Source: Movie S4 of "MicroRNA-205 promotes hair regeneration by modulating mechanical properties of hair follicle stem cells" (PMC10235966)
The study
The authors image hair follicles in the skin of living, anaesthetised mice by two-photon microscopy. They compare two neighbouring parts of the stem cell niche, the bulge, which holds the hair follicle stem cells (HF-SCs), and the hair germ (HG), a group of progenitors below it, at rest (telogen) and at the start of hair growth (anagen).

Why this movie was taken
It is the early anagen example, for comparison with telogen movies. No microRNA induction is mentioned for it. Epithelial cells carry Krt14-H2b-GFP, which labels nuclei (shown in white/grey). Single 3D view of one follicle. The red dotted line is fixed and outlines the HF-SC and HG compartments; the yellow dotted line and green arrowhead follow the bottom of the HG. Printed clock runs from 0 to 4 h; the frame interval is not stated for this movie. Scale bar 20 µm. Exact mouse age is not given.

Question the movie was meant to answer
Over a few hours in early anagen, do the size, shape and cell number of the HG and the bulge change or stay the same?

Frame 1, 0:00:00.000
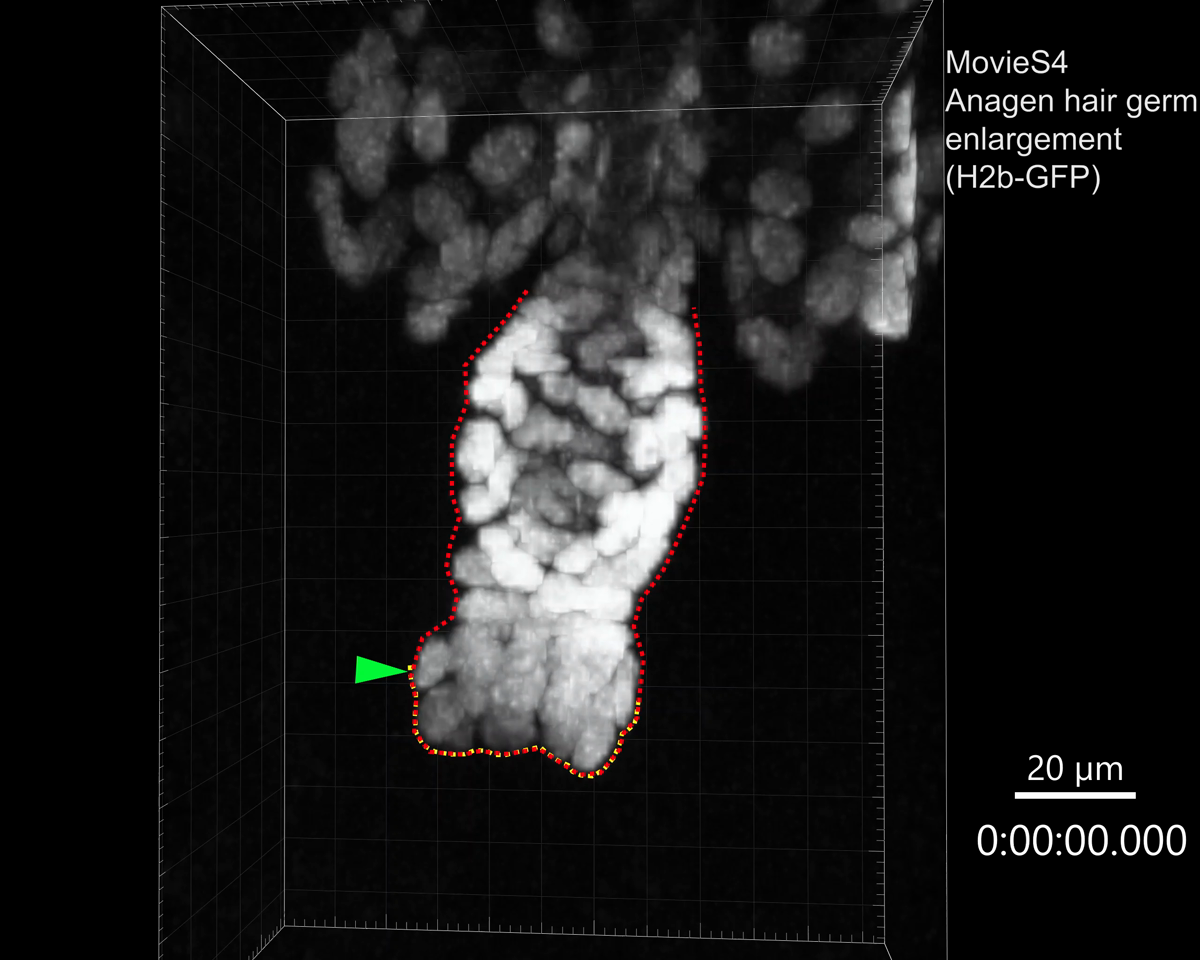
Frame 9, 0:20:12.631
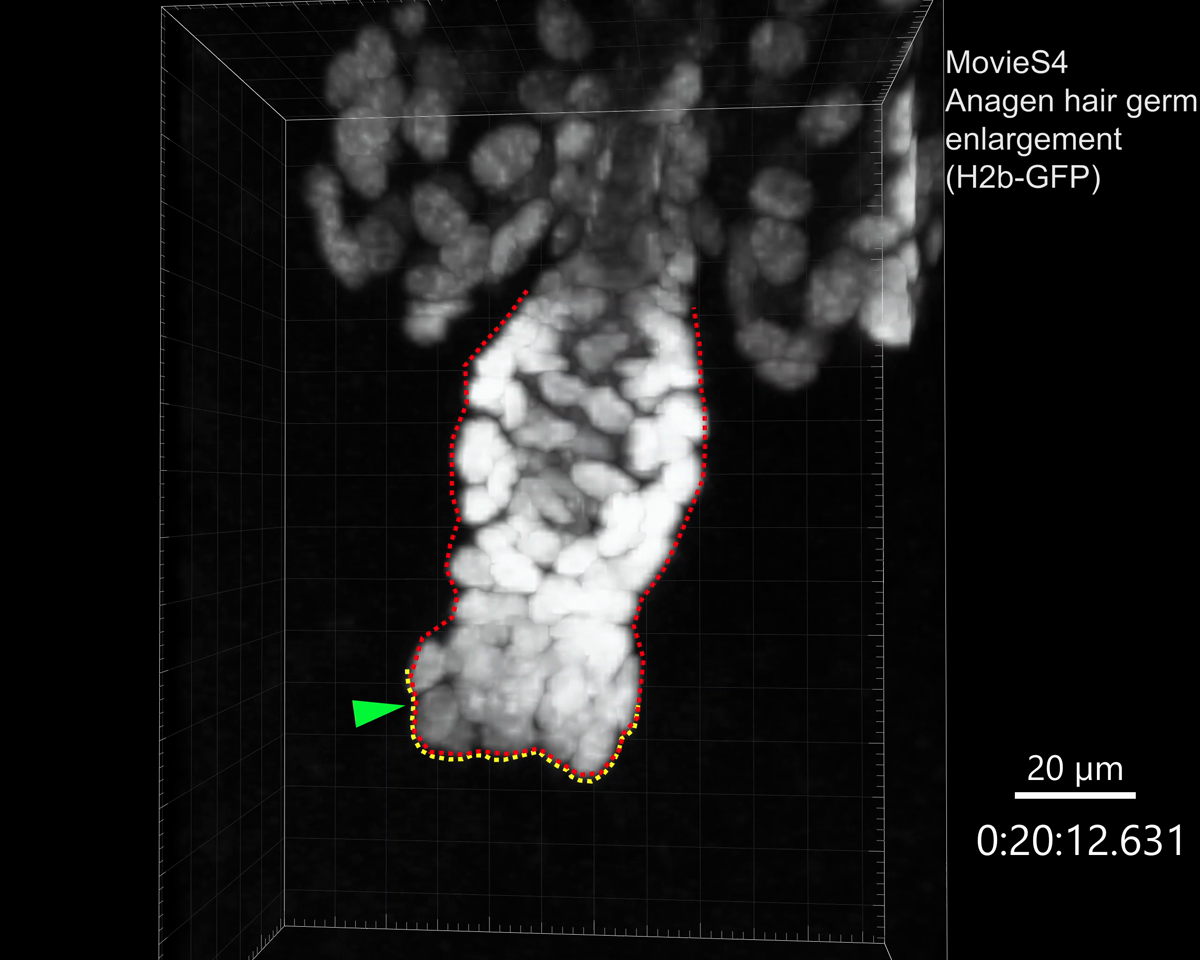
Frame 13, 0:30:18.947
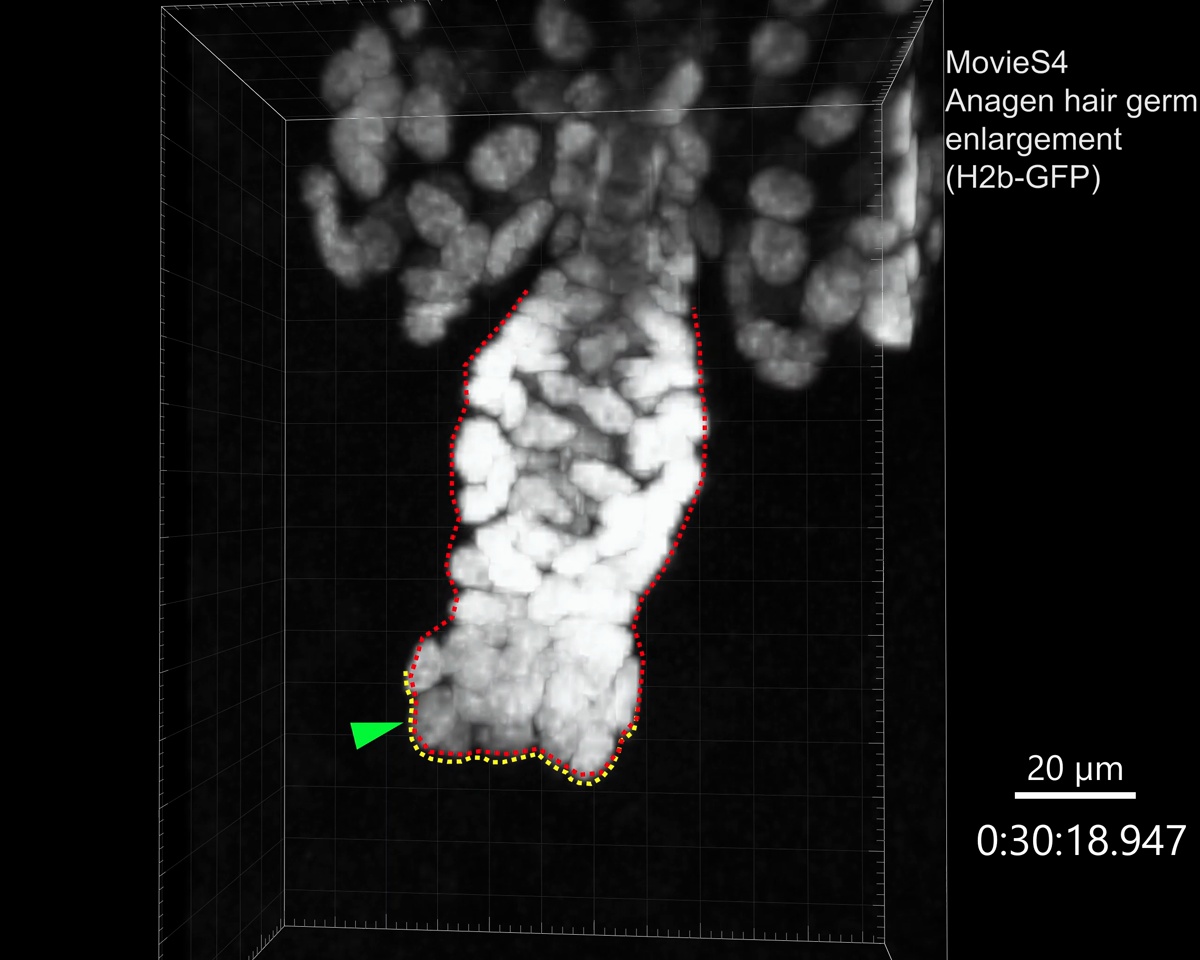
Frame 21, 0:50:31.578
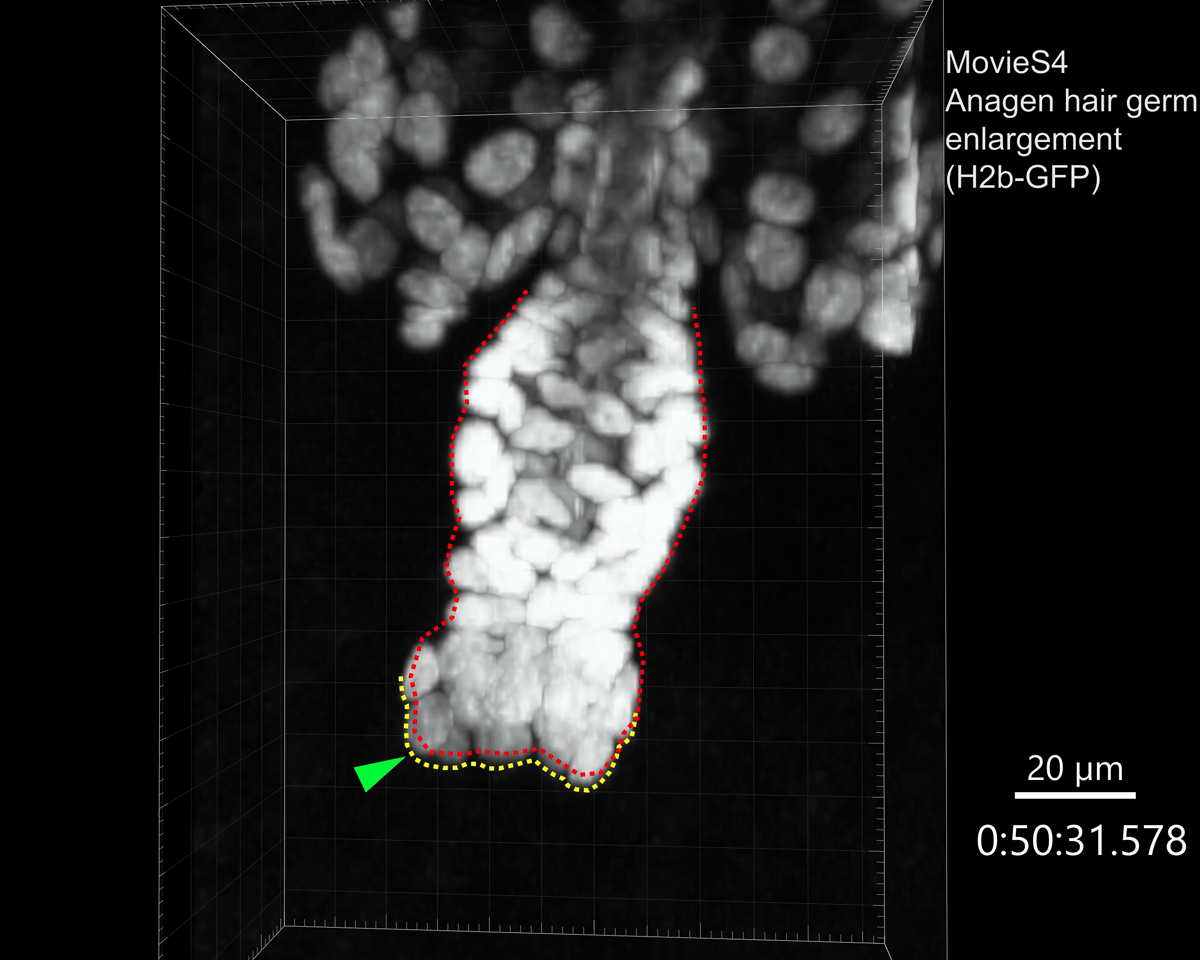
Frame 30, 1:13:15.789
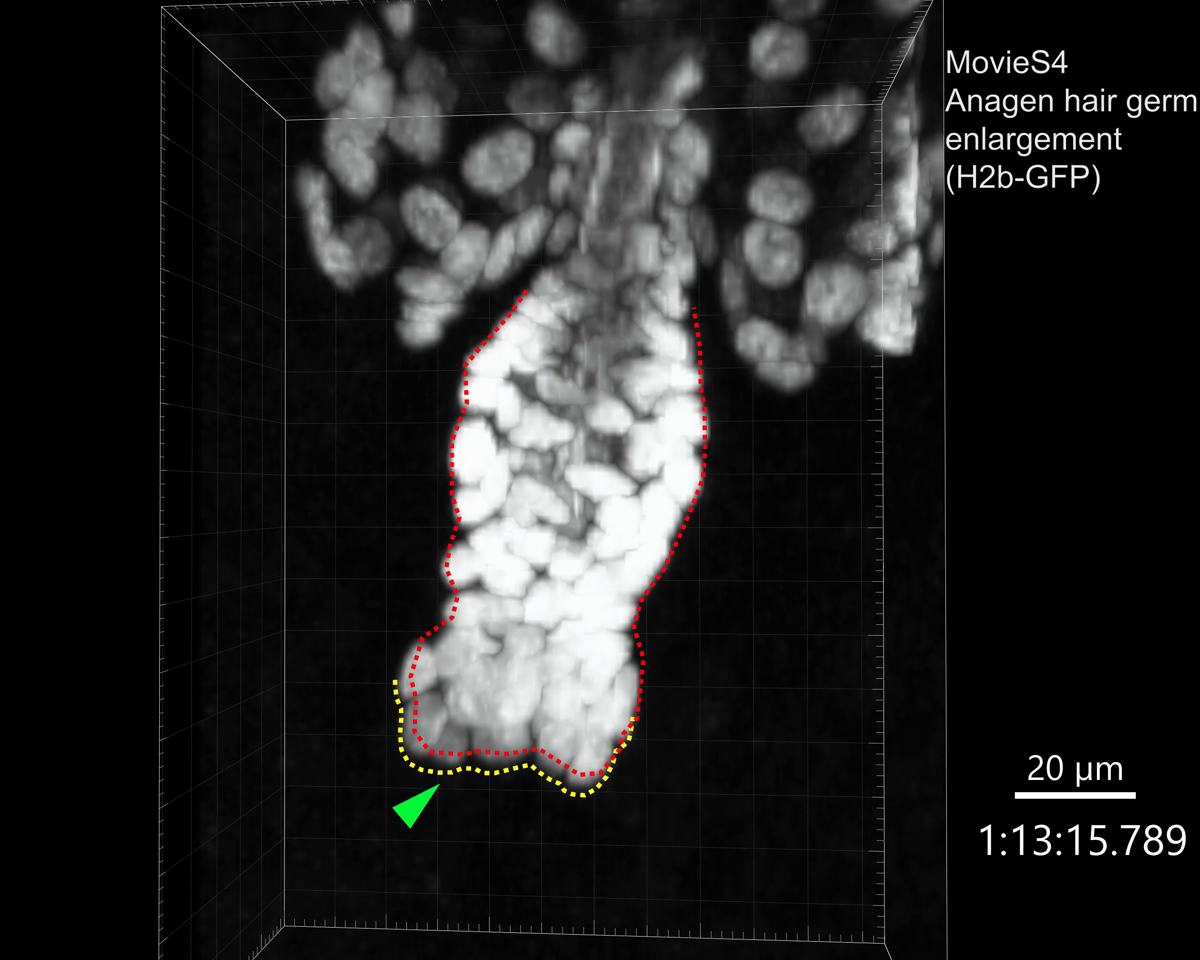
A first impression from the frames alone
Part of the germ's added length may be gained by the germ pulling away from the bulge at their border, not by growth at its base. Seen: early on, the border is an almost continuous band of packed nuclei. A small dark slit appears just below it on the visible face by about frames 20-22, becomes a hooked pocket by about frames 33-47, and stays open to the end beside an elongated, comma-shaped germ nucleus. A second gap opens just below the border on the opposite flank. Over the same period lower germ nuclei move about 2.5 µm from the bulge, while the base advances as a nearly unchanged contour. Inference: the displacement may be concentrated at the compartment boundary, with the germ sliding or loosening from a bulge that holds its length. Even enlargement of germ cells predicts spacing that grows throughout the germ. The notes describe the flank notch but not the pocket on the visible face, and do not ask where along the germ the length is added. Rotation or a depth change could also expose such a gap.

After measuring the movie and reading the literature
Hair germ stretches unevenly, without clear border separation
In this one follicle the hair germ moves about 2.5 µm away from the stem cell bulge in the image, with the stretch concentrated at their border in one half of the visible face but not the other, and the dark pocket at the border was already there at the start and widened only after roughly 60-65% of the movement was done.

Tests that would decide this, 3D tracking of nuclei and a membrane or adhesion label, cannot be run on a single rendered nuclear view. All displacements here are projected, in one follicle.

The question is where a hair germ gains its length in early anagen: throughout its cells, or at the border where it meets the bulge. The germ does move away. Over 41 distinct volumes, germ nuclei move down about 2.4-2.75 µm while the mid bulge moves about 0.3 µm. The first reader's 2.5 µm holds.

The pocket is real but its history was misread. A dark pit at the same place is visible in frame 1, as deep as at the end. Its area falls from 4.4 to about 2-3 µm² by frames 23-25, then grows to about 18-19 µm². By frame 25, 62-64% of the displacement was done. The pocket therefore cannot be the opening through which most length was gained, though it grows along with the last third. Gaps also appear in the lower bulge, and the opposite-flank gap is weak.

The displacement profile is divided. In 1 of 2 halves, the left, nearly all the gain (1.8-2.2 µm) lies across the border. On the right only 0.5-0.7 µm lies there; the lower bulge contributes 1.1-1.2 and the germ about 0.8-0.9. Both flow methods told a synthetic ramp from a step. Patch medians lean towards a step, but scatter widely.

Other movies do not settle it: 1 of 2 tracked shows a step near the border. In contracting telogen (S1) it is reversed, about 1.8 µm, with no pocket. In the miR-205 follicle (S5) it lies in the lower bulge, and a pocket opens inside the germ.

Cautions are strong. Brightness rises sharply early, left-side tissue including epidermis shifts left, and the ear is under a pressed coverslip. Tilt could contribute. The pocket may hold an unlabelled melanocyte stem cell, untested.

The source plots germ enlargement and slight bulge widening, and its legend says the bulge also enlarges; the parts read do not ask where along the axis length is added. Appendix 2 and Figs 2-6 were not viewed. My reading is uneven stretch of soft tissue below a stiffer bulge (55%). Separation at the border is less likely (20%). A compliant border layer that stretches and shortens remains possible (15%, overlapping these).

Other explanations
1. Germ sliding or loosening from the bulge at the border (first reader), about 20%. For: left half, patch medians, late pocket, S1. Against: right half, lower-bulge motion, pit present at frame 1, pocket lag. H2B-GFP shows nuclei only, so loss of adhesion cannot be seen.
2. Rendering, tilt, depth or brightness change accounts for much of it, about 20%. For: mean germ intensity rises 142 to 202 by frame 35 and the epidermis by about 75%; the left side of follicle and epidermis shifts 2-3 µm left while the right hardly moves; the hair shaft becomes visible; most motion is early, as for many follicles in Fig 1D; descriptor registration and a pressed coverslip. Against: a rigid in-plane shift cannot give about 2.5 µm germ motion with a nearly static upper bulge. A depth-dependent tilt is not excluded.
3. Purely even germ growth, about 5%. Against: left-half step.
Pocket identity only (separate from these shares): an unlabelled cell such as a melanocyte stem cell, about 20%. For: these cells live in the germ and become dendritic in early anagen (PMC10132989). Against: no melanocyte label here, untested.

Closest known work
Nearest: PMC10235966 (source, opened): same movie; reports germ enlargement, the stiffness difference and slight bulge enlargement. Left as new: the axial displacement profile and the pocket's timing, in one follicle.
PMC10132989 (opened, selected passages): live imaging of melanocyte stem cells in the germ, dendritic in early anagen and moving between germ and bulge; offers an unlabelled-cell reading of the pocket; does not treat epithelial strain in those passages.
Four searches gave no title or opening describing separation of germ from bulge; PMC7027765, PMC8436095 and PMC13606840 were seen as openings only. Earlier live-imaging work on hair regeneration known from memory was not retrieved or checked, so absence from print is weakly established.

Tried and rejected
Unregularised patch tracking: row medians favour a step near y600-630 but are too scattered in the germ to rely on. Silhouette thresholds for base and width: confounded by rising brightness. Dark-area box on the right flank: no net opening, though the kymograph shows a late gap. Rotation test from lateral motion: cannot separate rotation from widening in one view. S1 loses brightness early (133 to 95) and S5 has a jump between volumes around frames 26-28, so their profiles are weaker evidence. Checks returned no output and are not used. S2 was not tracked; S3 has no nuclear label.

